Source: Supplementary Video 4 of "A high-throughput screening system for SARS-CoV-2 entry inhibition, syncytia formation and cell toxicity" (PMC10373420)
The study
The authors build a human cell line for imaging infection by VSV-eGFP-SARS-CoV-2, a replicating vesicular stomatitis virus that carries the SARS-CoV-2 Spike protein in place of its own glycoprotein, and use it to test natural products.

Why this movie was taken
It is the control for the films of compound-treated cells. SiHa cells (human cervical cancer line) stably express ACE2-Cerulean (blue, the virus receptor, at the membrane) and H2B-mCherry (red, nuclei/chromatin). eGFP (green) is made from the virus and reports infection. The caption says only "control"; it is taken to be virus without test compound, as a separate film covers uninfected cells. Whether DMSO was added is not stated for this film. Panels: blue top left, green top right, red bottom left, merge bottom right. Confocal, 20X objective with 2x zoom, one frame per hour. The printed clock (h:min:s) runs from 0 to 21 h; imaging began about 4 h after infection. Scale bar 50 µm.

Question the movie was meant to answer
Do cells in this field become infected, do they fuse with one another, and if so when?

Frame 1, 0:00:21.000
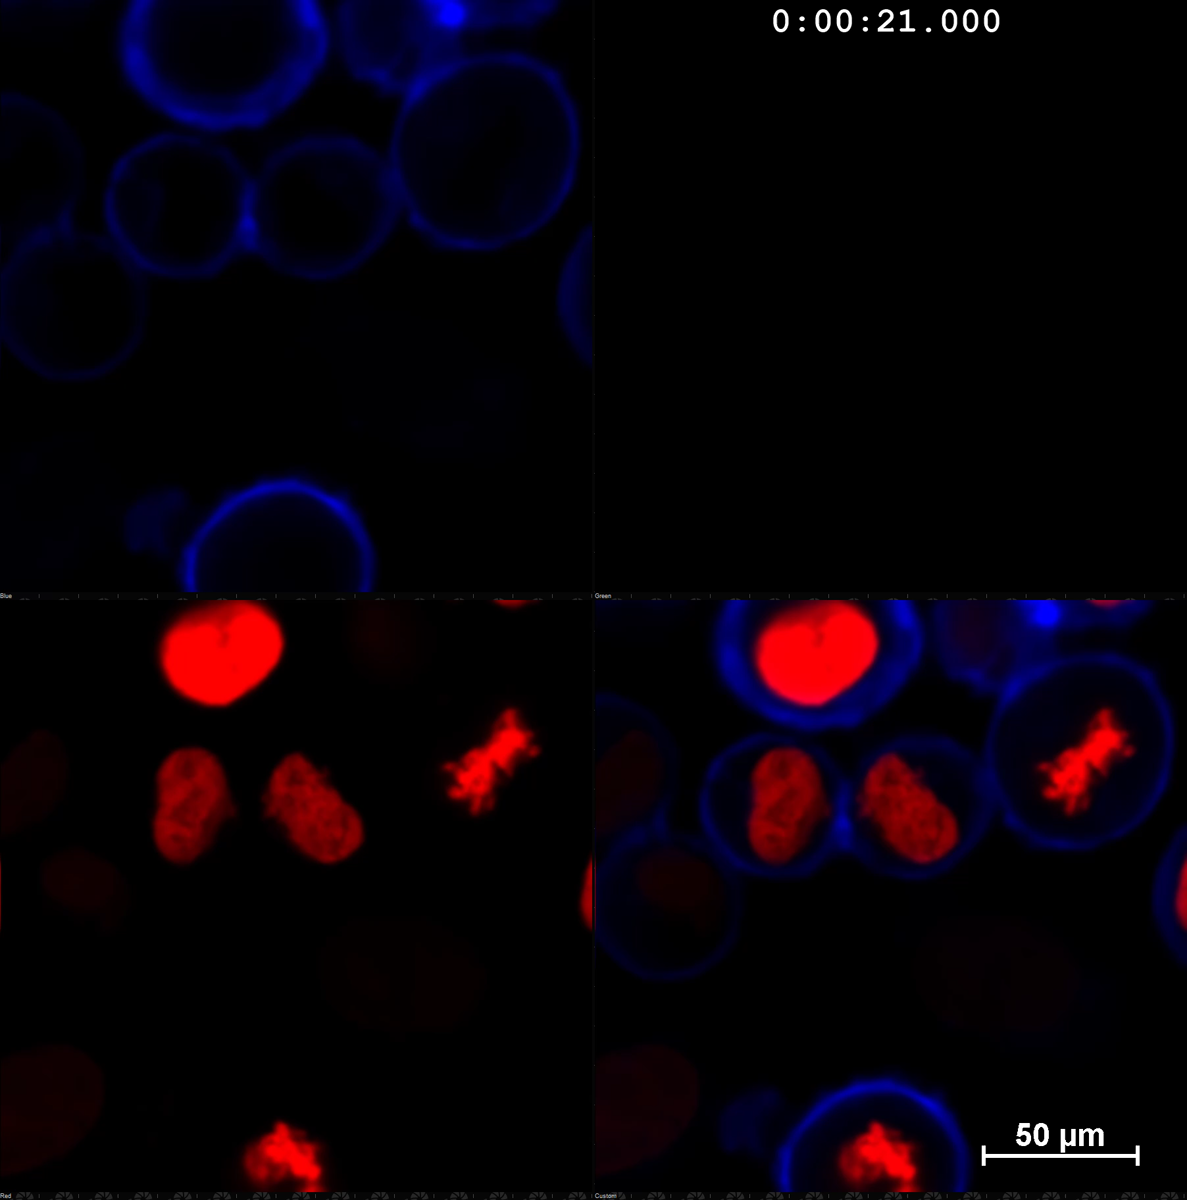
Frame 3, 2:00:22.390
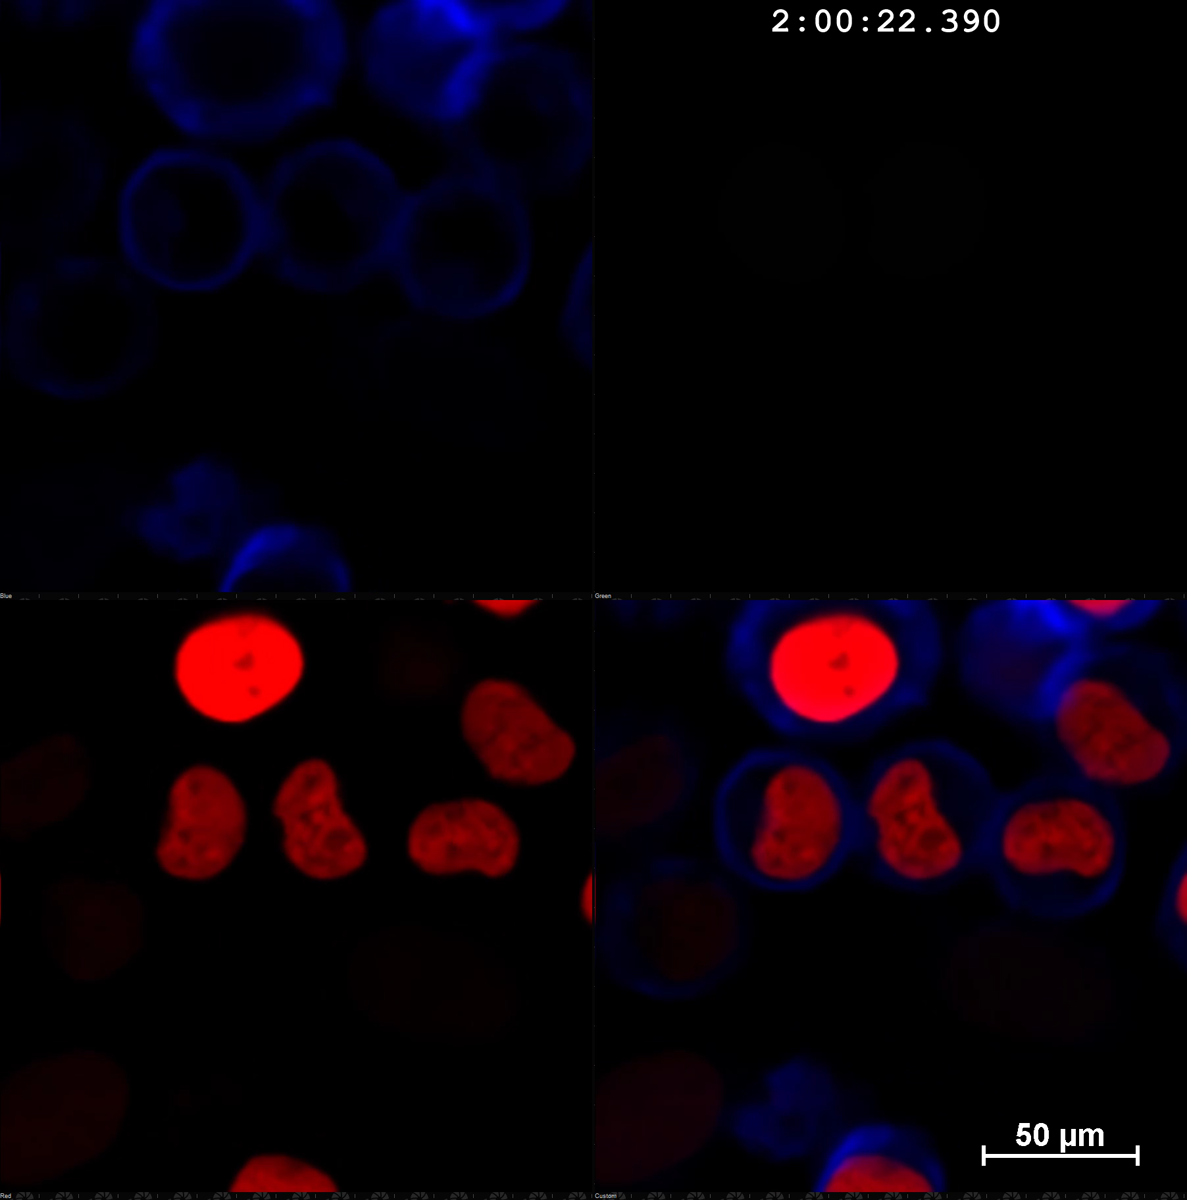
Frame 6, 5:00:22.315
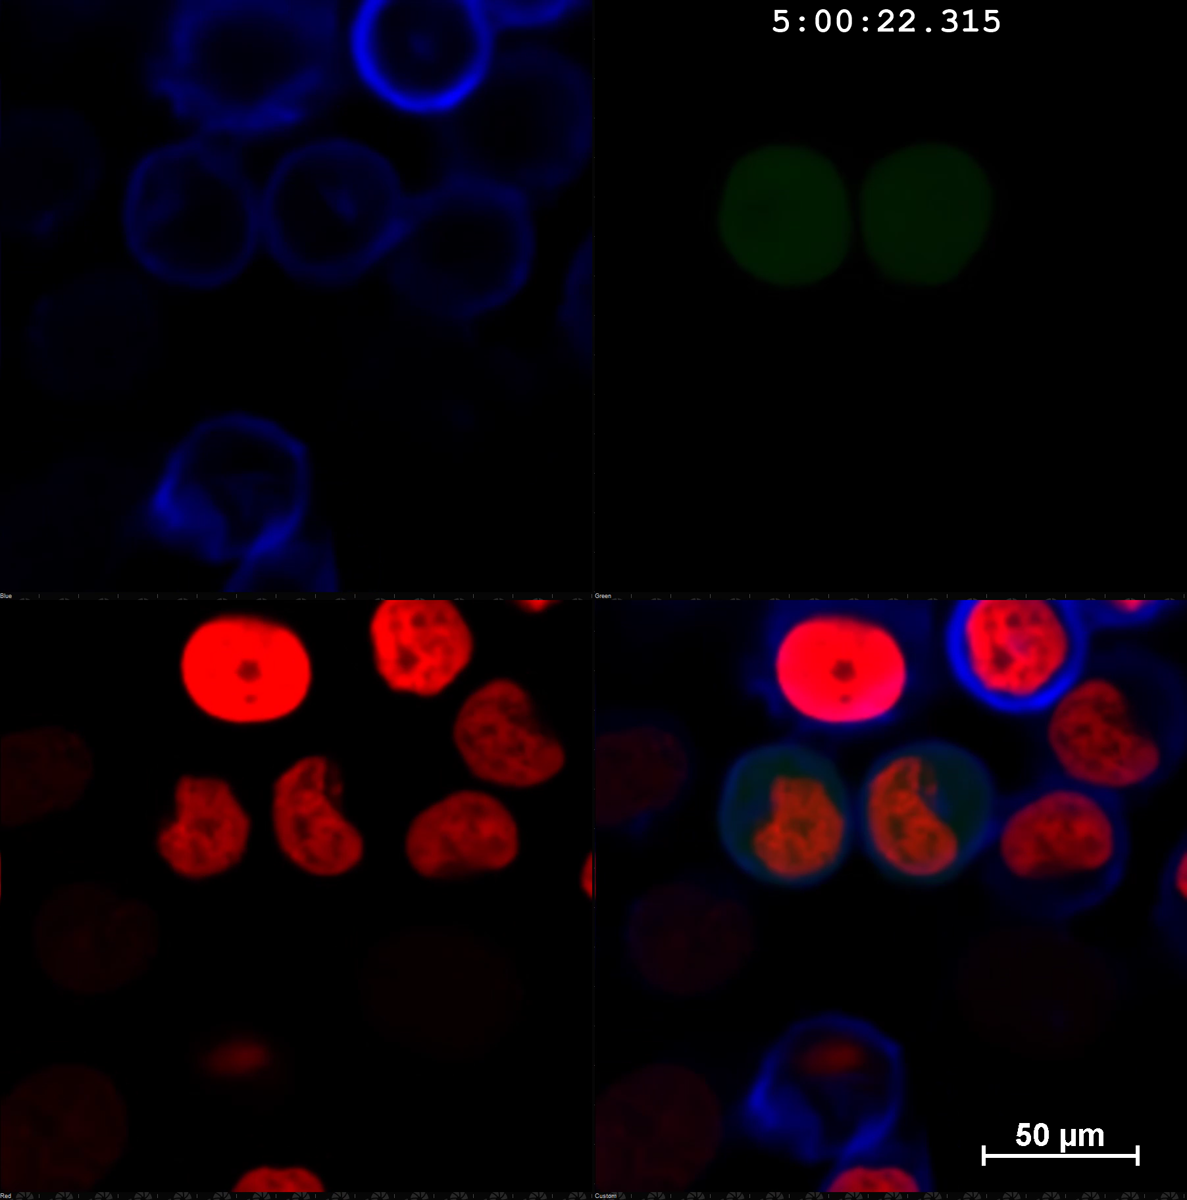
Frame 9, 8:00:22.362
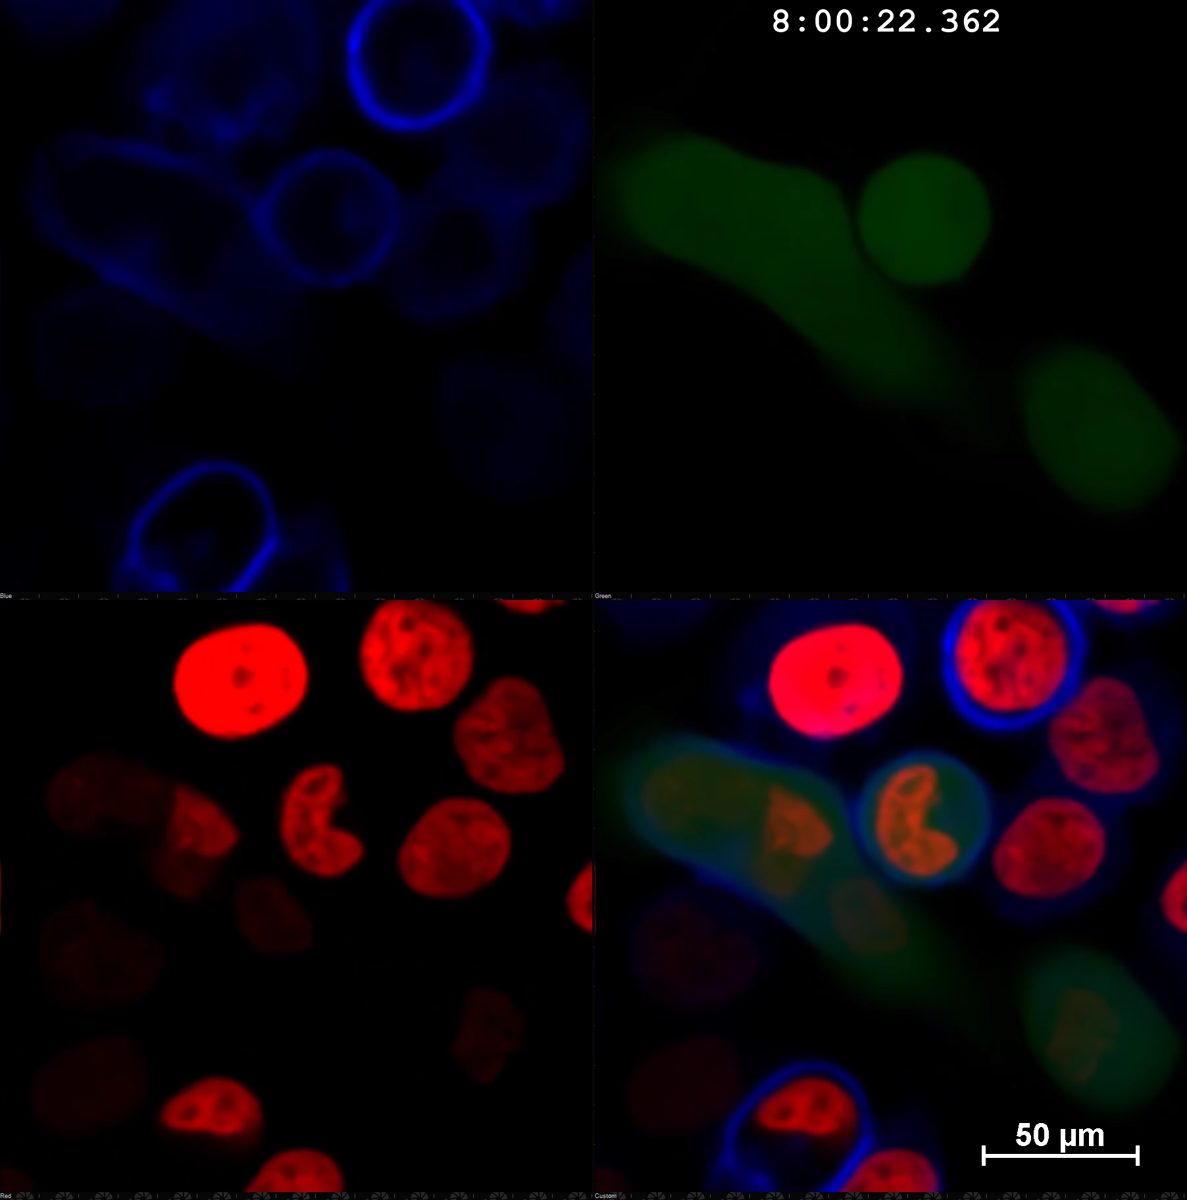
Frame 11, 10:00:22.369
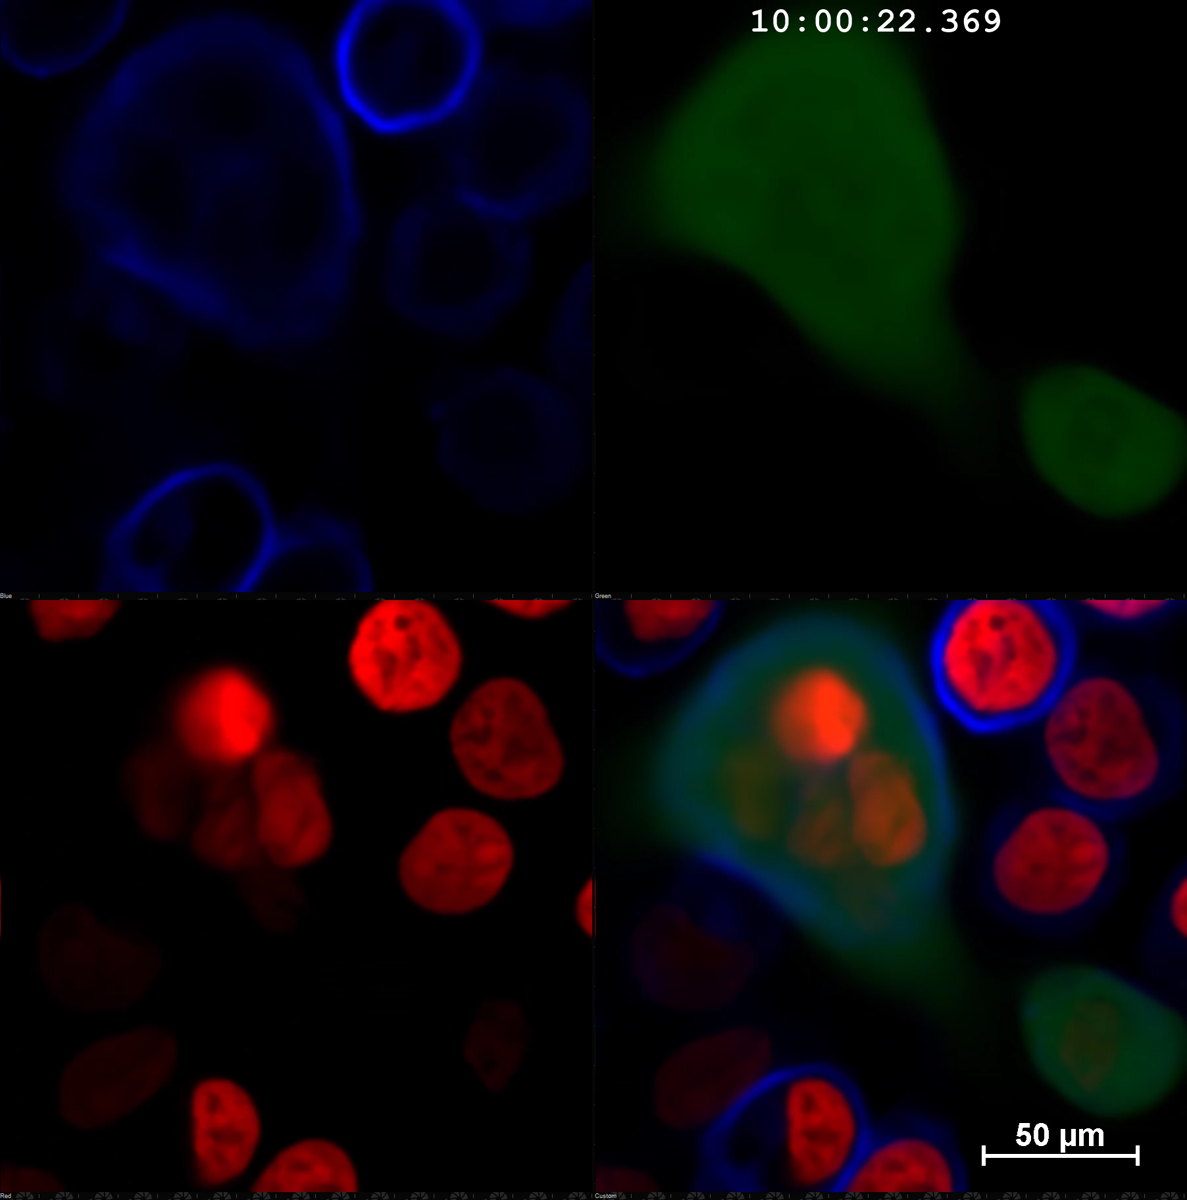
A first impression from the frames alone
Infected-infected contact stays unfused for hours while eGFP-negative neighbours fuse first: possible fusion interference. Seen: the two first eGFP-positive cells touch from before the first eGFP trace (3 h) and keep separate outlines until 9 h. In that time one of them merges with an eGFP-negative cell (by 8 h) and the syncytium takes in another (by 9 h), before the infected sister joins (by 10 h). A second infected cell, one daughter of the later division, never clearly merges, although its sister probably did within an hour of division. Known: a cell that makes Spike can bind and retain its own ACE2. Inference: established infected cells may lose usable surface ACE2 and become poor fusion partners for each other, like receptor interference in other viruses, so the syncytium would preferentially recruit uninfected cells. The early-fusing daughter had only low eGFP, which could fit a cell whose ACE2 was not yet blocked. Contact area and proteases are alternatives, and this is one field.

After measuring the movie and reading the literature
Touching infected cells fused late; interference unsupported
In one control film two touching infected cells stayed separate for hours while one of them fused with other cells, but in 4 of 4 other infected films the first merger we followed was between two infected cells, so these films do not show that infected cells resist fusing with each other.

The decisive test, timing fusion for matched contacts while measuring accessible ACE2 and Spike, cannot be run on these films. The weaker test, which mergers come first elsewhere, went against the claim: 0 of 4 other infected films show dark-first recruitment.

The core sight is real in one pair. Cells A and B brighten together, share a small ACE2-rich junction and keep a green dip between them through 9 h. A joins a left neighbour and then the top cell, each dark one frame before. B is inside by 10 h, one frame after the top cell.

The contrast is weak. The syncytium at 8 h also holds a dim nucleus best read as a daughter of the dividing cell, already eGFP-positive at 7 h. Neither it nor the left neighbour visibly touched A in the slice an hour earlier, so one plane does not tell who could fuse. B also touched a dark cell, R, for about as long as it touched A, and they did not fuse; after 10 h they are apart, so R says nothing later. The second daughter stands away from the syncytium. Tagged ACE2 at the A-B junction did not fall, but accessible ACE2 was not measured.

In each of the four other infected films, the first merger I followed joined two green cells. In Video 1 two merge between 6 and 7 h among dark neighbours (whole field not scored). In Video 2 a bright cell merges with its neighbour at 17-18 h, after both are green. In Video 6, drug treated, two merge by 8-9 h while dark mitotic neighbours wait. In Video 10, drug treated, two merge near 19 h and dark neighbours do not. The uninfected film shows no merging in eight sampled frames.

Some results favour the first reader. Green pairs in Videos 2 and 10 stayed unfused for about 6 and 9 h. Video 2 later took in a dark and a nearly dark cell, and Video 6 a dark one within an hour. Small pores could also make a neighbour green before visible merging. I therefore claim neither interference nor the opposite preference.

The best account is variable delay between contact and Spike-driven fusion, starting near 12 h after infection as the paper plots. The nearest paper opened, a live co-culture study, saw fusion within minutes or after longer contact. The order of merging is seen; the cause is untested. What remains new is one late pair without a mechanism.

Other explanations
1. ACE2 blockade between infected cells (first reader), about 6%. For: A-B delay, the N1 and T order, and the long green-green delays in Videos 2 and 10. Against: green-green first in 4 of 4 other films; C1 probably in the first merger; B-R did not fuse; dark neighbours in Video 10 did not fuse at all in the film. Accessible ACE2 not measured.
2. Opposite preference, infected with infected, about 6%. For: the same 4 of 4. Against: such pairs may only be the oldest infections; early small pores could leak eGFP so a neighbour looks infected before visible merging; N1, T and the Video 6 lower cell went from dark to merged within an hour.
3. Geometry outside the slice as the full cause, about 7%; probably contributes. For: N1 and C1 join without visible prior in-plane contact. Against: A-B and B-R do share an in-plane junction.
4. Codec or imaging artefact making the A-B gap, under 1%. Against: green dip and blue ridge in 6 frames.

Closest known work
NEAREST OPENED: PMC8104966 (keyword passages): live co-cultures of Spike cells and ACE2 cells; fusion proceeds from ACE2-Spike synapses, often within minutes, frequently after longer. Same: variable delay between contact and fusion. Differs: separate donor and acceptor cells, no infected-infected pair. Left as new: one late A-B pair with no mechanism, not a finding. PMC10373420 (source; passages, Figs 3 and 10): same system, onset time only. PMC10507024 (abstract only): ACE2 clustering at contacts before pore formation. PMC8610983 and PMC7772528 (search openings only): ACE2 lowered by infection or Spike, which is the premise, not fusion interference. PMC10531702 (keyword search inside, no match). No paper testing ACE2 blockade of fusion between infected cells appeared in searches 28, 29, 32, 33 and 37; this is not proof of absence.

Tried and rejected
Frame-8/9 intensity changes (A lags B; B's summed green falls 27% at 8 h) as eGFP draining through a pore: not accepted, B's ACE2 also brightens then dims over these frames, which fits focus. Abrupt eGFP in the dividing C pair (0 to 15 in an hour) as transfer from A: cannot tell, the mother was dim and coming into focus. Faint frame-8 contours as cell processes: probably compression, as one follows the next frame's syncytium edge. C2 as a refractory infected cell: rejected, no clear contact. R's lack of fusion after 10 h as evidence: rejected, contact is lost.

